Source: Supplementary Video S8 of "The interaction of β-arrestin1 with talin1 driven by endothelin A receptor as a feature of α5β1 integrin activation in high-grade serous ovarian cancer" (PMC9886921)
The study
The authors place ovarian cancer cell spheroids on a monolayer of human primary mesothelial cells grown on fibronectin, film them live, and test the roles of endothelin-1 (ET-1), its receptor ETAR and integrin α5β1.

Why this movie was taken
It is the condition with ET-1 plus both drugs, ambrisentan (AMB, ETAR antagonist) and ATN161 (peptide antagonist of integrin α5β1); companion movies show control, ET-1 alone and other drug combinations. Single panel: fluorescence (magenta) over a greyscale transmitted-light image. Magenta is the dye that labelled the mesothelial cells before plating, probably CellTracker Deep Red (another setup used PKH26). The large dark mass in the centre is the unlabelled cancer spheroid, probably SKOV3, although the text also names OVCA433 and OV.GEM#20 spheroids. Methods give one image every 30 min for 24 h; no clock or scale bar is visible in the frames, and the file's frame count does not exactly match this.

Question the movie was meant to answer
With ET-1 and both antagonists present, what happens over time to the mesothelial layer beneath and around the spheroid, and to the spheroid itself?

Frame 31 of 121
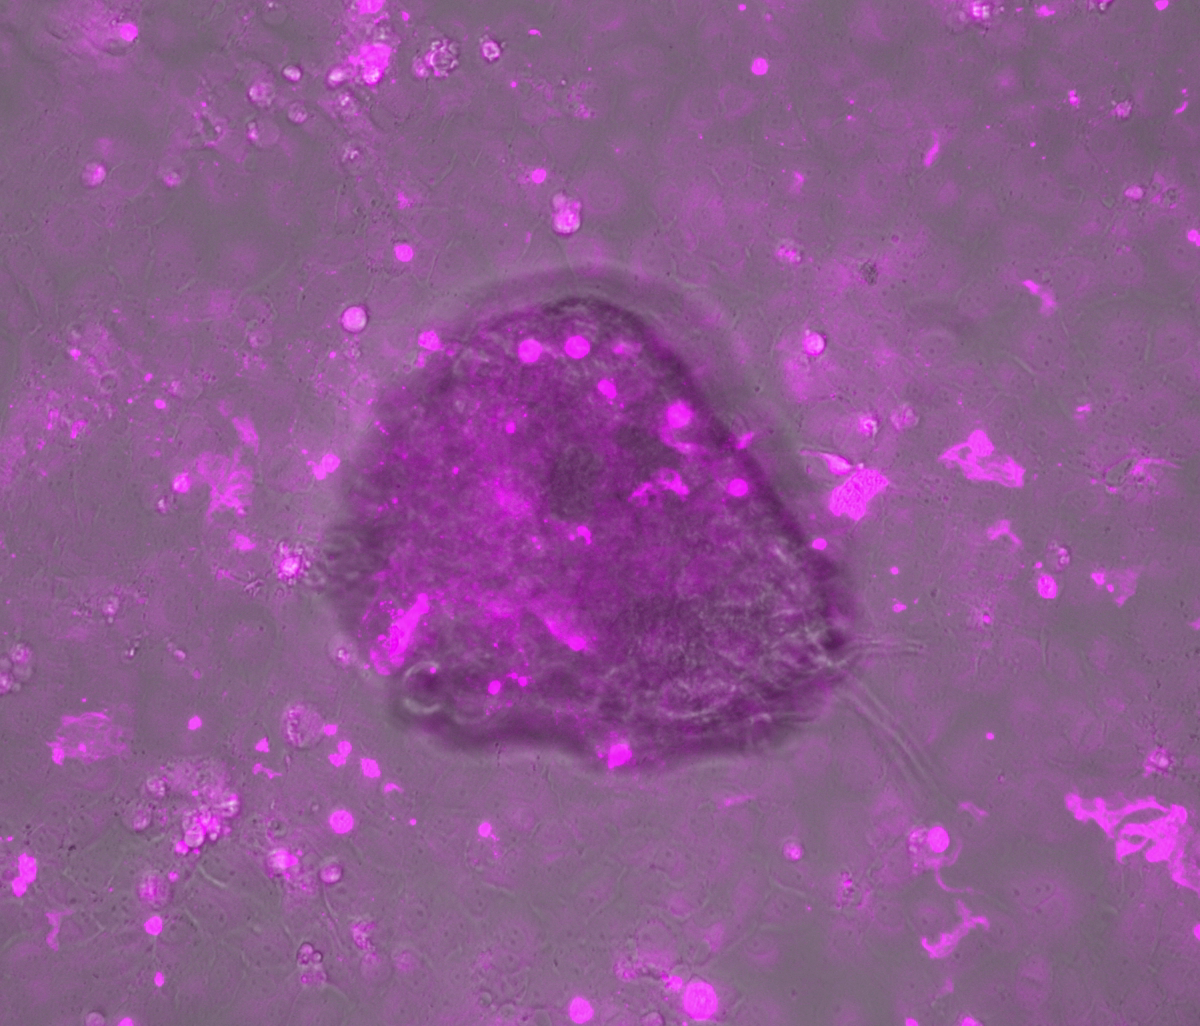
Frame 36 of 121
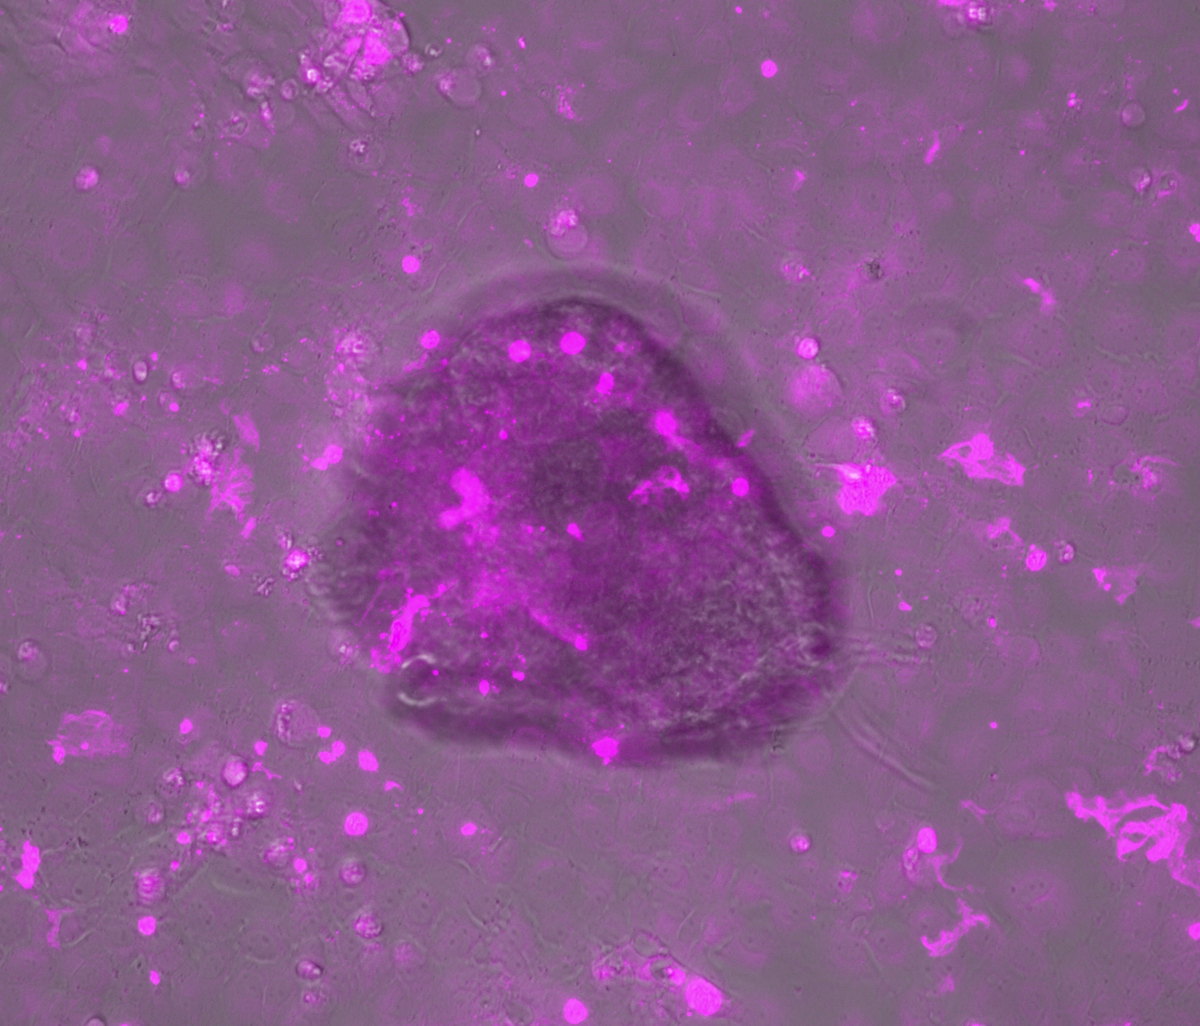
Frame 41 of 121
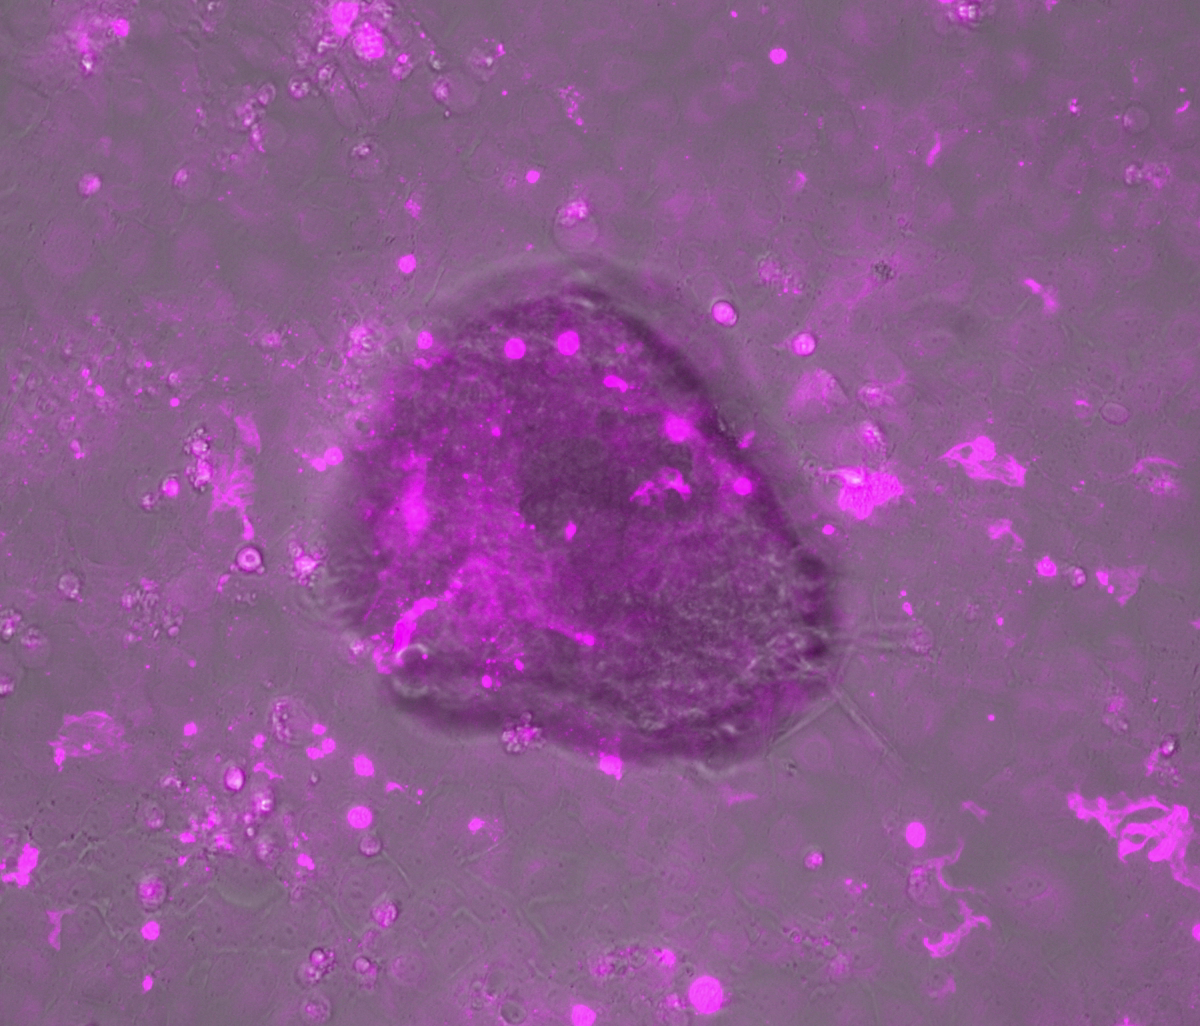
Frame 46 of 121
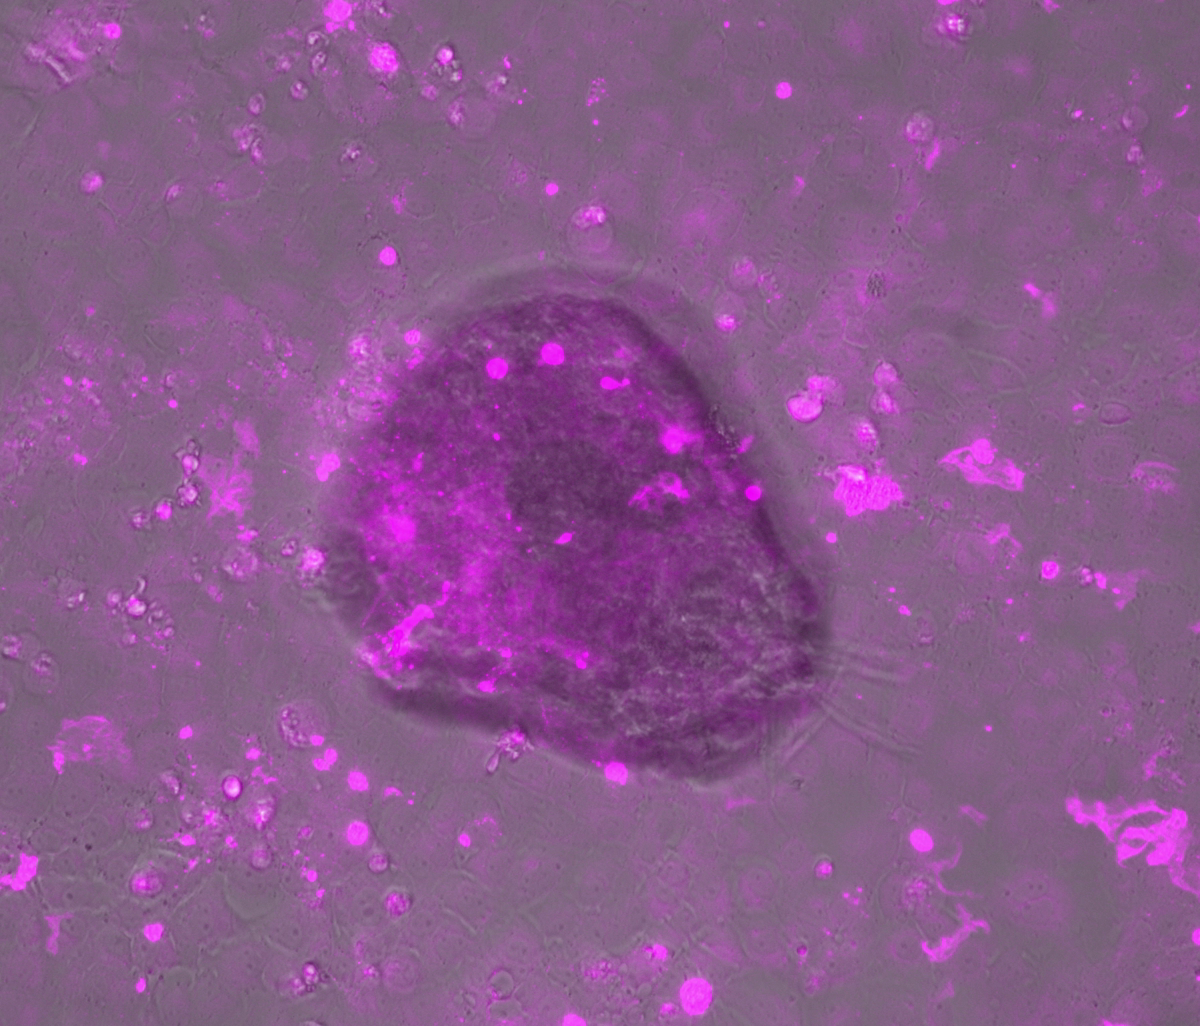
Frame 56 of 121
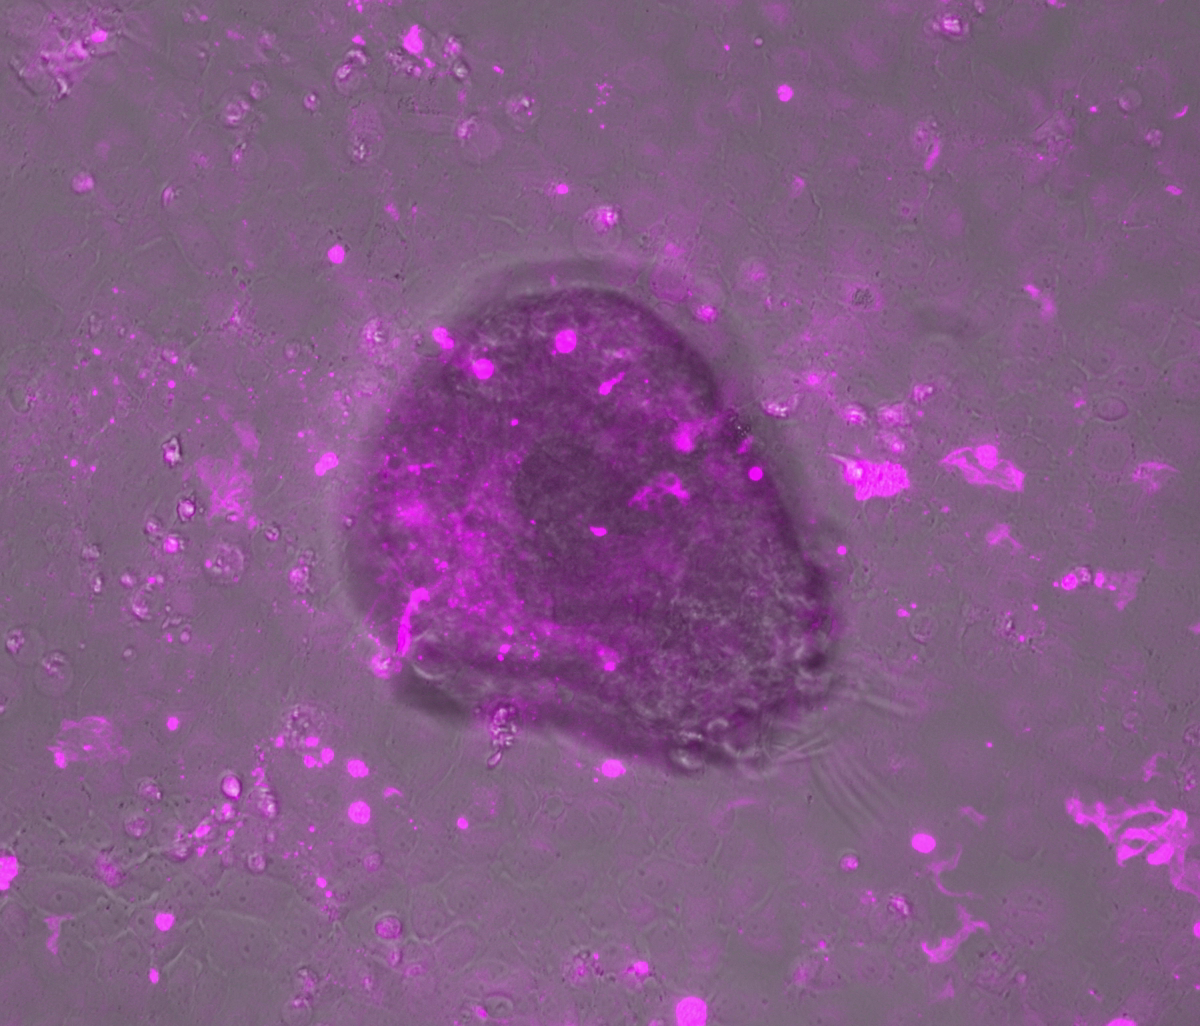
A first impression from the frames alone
Scattered label under or in the spheroid is gathered into a two-armed linear streak. Seen: a bright body near the flank and an elongated labelled cell further in become diffuse streaks, then by about frames 83-103 a sharp V-shaped structure with straight arms, one running roughly parallel to the lower margin. Afterwards one arm breaks into patches and the other becomes kinked. Label elsewhere in the footprint does not align this way. Inference: mesothelial cells may be stretched along local tension lines, or compacted against a basal ridge, until the tension is released. That would be evidence of force on the layer despite both antagonists. Labelled cells migrating along grooves between cancer cells could look similar.

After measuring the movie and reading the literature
Torn mesothelial sheet may heap into a V
In one movie of a cancer-cell ball treated with both blocking drugs, a hole opens in the dyed cell layer beneath and nearby dye then concentrates into a bright V-shaped strand that later breaks up; the strand may be torn sheet drawn together, but its cause is untested.

What is not tested comes first. Cells were not tracked from hole to strand, depth is unknown, and no movie inhibits myosin in this condition. This is one event in one spheroid; 0 of 5 other movies opened shows a bright connected V.

The V itself is real, though its history differs from the first account. Only 24 of the 121 file frames are distinct. A bright flank body, an inner elongated cell and a faint arch between them exist at frame 1. The flank body already lies at 44-63 degrees in frames 1-31 and lengthens unevenly, from aspect 1.45 to 3.7 at frame 66. The inner arm has no steady axis to frame 26, is a band at 131-158 degrees in frames 31-86, then swings and fragments. Excess label in the region rises from about 4k to 10-12k normalised units, about twofold in absolute terms, and falls to 5.5k; another threshold gives the same rise and fall. The arms are beaded and ragged.

The first account missed a hole in the mesothelial layer. It is present up and right of the streak by frame 16 and reaches 12.3k pixels at frame 51 and 14.2k at frame 66; the V connects at about frame 61. A second small gap later opens between the arms. I therefore favour, at about even odds, sheet retracting from the opening and gathering with already bright cells into a strand.

Several results speak against this. Most hole growth was over before the largest rise in label. Of five movies with a hole by eye, only S8 has a bright V. S9 has a hole without a strong rim, and S7, the same two drugs without ET-1, has neither. The bright cells predate the hole, so simple elongation of those cells is a serious rival. In favour, fainter septa or rims appear by eye in three of five other movies (S1, S2, S10), but the automatic test does not detect them.

Force is not shown. Lengthening and break-up would suit tension, compaction, crawling cells or trapped debris, and no recoil is resolved.

The paper's Fig. 6C outlines three openings for this spheroid, one beside the streak, and reports low, non-zero clearance; Supplementary Fig. 7 shows related holes. It measures hole area and does not name the strand in the passages read. Retraction of labelled mesothelium under spheroids is already a readout elsewhere (PMC6769856). What is left is one strand's time course. Replicates with depth imaging and cell tracking would decide.

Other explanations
1. Elongation or migration of one or two already bright mesothelial cells, perhaps along grooves between cancer cells (about 30%). For: flank body, inner cell and faint arch exist at frame 1; the flank arm keeps its axis to about frame 101. Against: label about doubles in the region and the inner arm is beaded. That diffuse sheet label feeds it was not measured.
2. Dying mesothelial debris collected at a fold under the spheroid (about 12%). For: blebbing bodies around the spheroid, puncta along the arms, a fold parallel to the lower margin. Against: connected strands persist over many images.
3. Focus, projection or display effect (about 8%). For: median and haze change, the threshold follows the median, epifluorescence. Against: the rise is gradual over many distinct images and found with two thresholds and three box placements.
4. Tension cable that snaps: a sub-case that none of the measurements establishes. For: elongation, then angle change and break-up. Against: no recoil is resolved; flank half-length falls slowly (31 to 24 px over frames 66-121); the inner arm broadens gradually.

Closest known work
Nearest opened: the source, PMC9886921. Same: this movie, hole opening, residual clearance with both drugs, traction framing. Differs: endpoint area only; no strand history. What is left as new is only the time course of one strand beside a hole.
PMC6769856 (opened, passages): retraction or displacement of labelled mesothelium under ovarian spheroids is the readout; returned passages describe no strands.
PMC12110144 (opened, passages): clearance by endometriosis spheroids; no retraction or strand passage returned.
PMC11525174 (not opened; search result only): rupture of stretched epithelial monolayers. PMC13469578 (not opened; search result only): model of spontaneous holes in monolayers.
The source's reference 22 (myosin-force clearance) was not found; a guessed id opened an unrelated paper.

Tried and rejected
Phase-correlation registration found wrong shifts in early frames; template matching had NCC 0.04-0.31 to frame 36 and hit its limit through frame 66, so no motion is claimed. The first hole mask caught intercellular gaps; the seeded one is unreliable at frames 1, 11, 116 and 121. The dark streak in the green channel may be overlay blending and was not used. The cross-movie component test misses faint septa seen in S1. A ROCK conclusion was dropped: S9 (Y27632) lacks a strong rim but S10 (Y27632+ET-1) has one. An earlier statement that diffuse sheet label fades around the V was dropped as unmeasured. Opening S6 was refused.

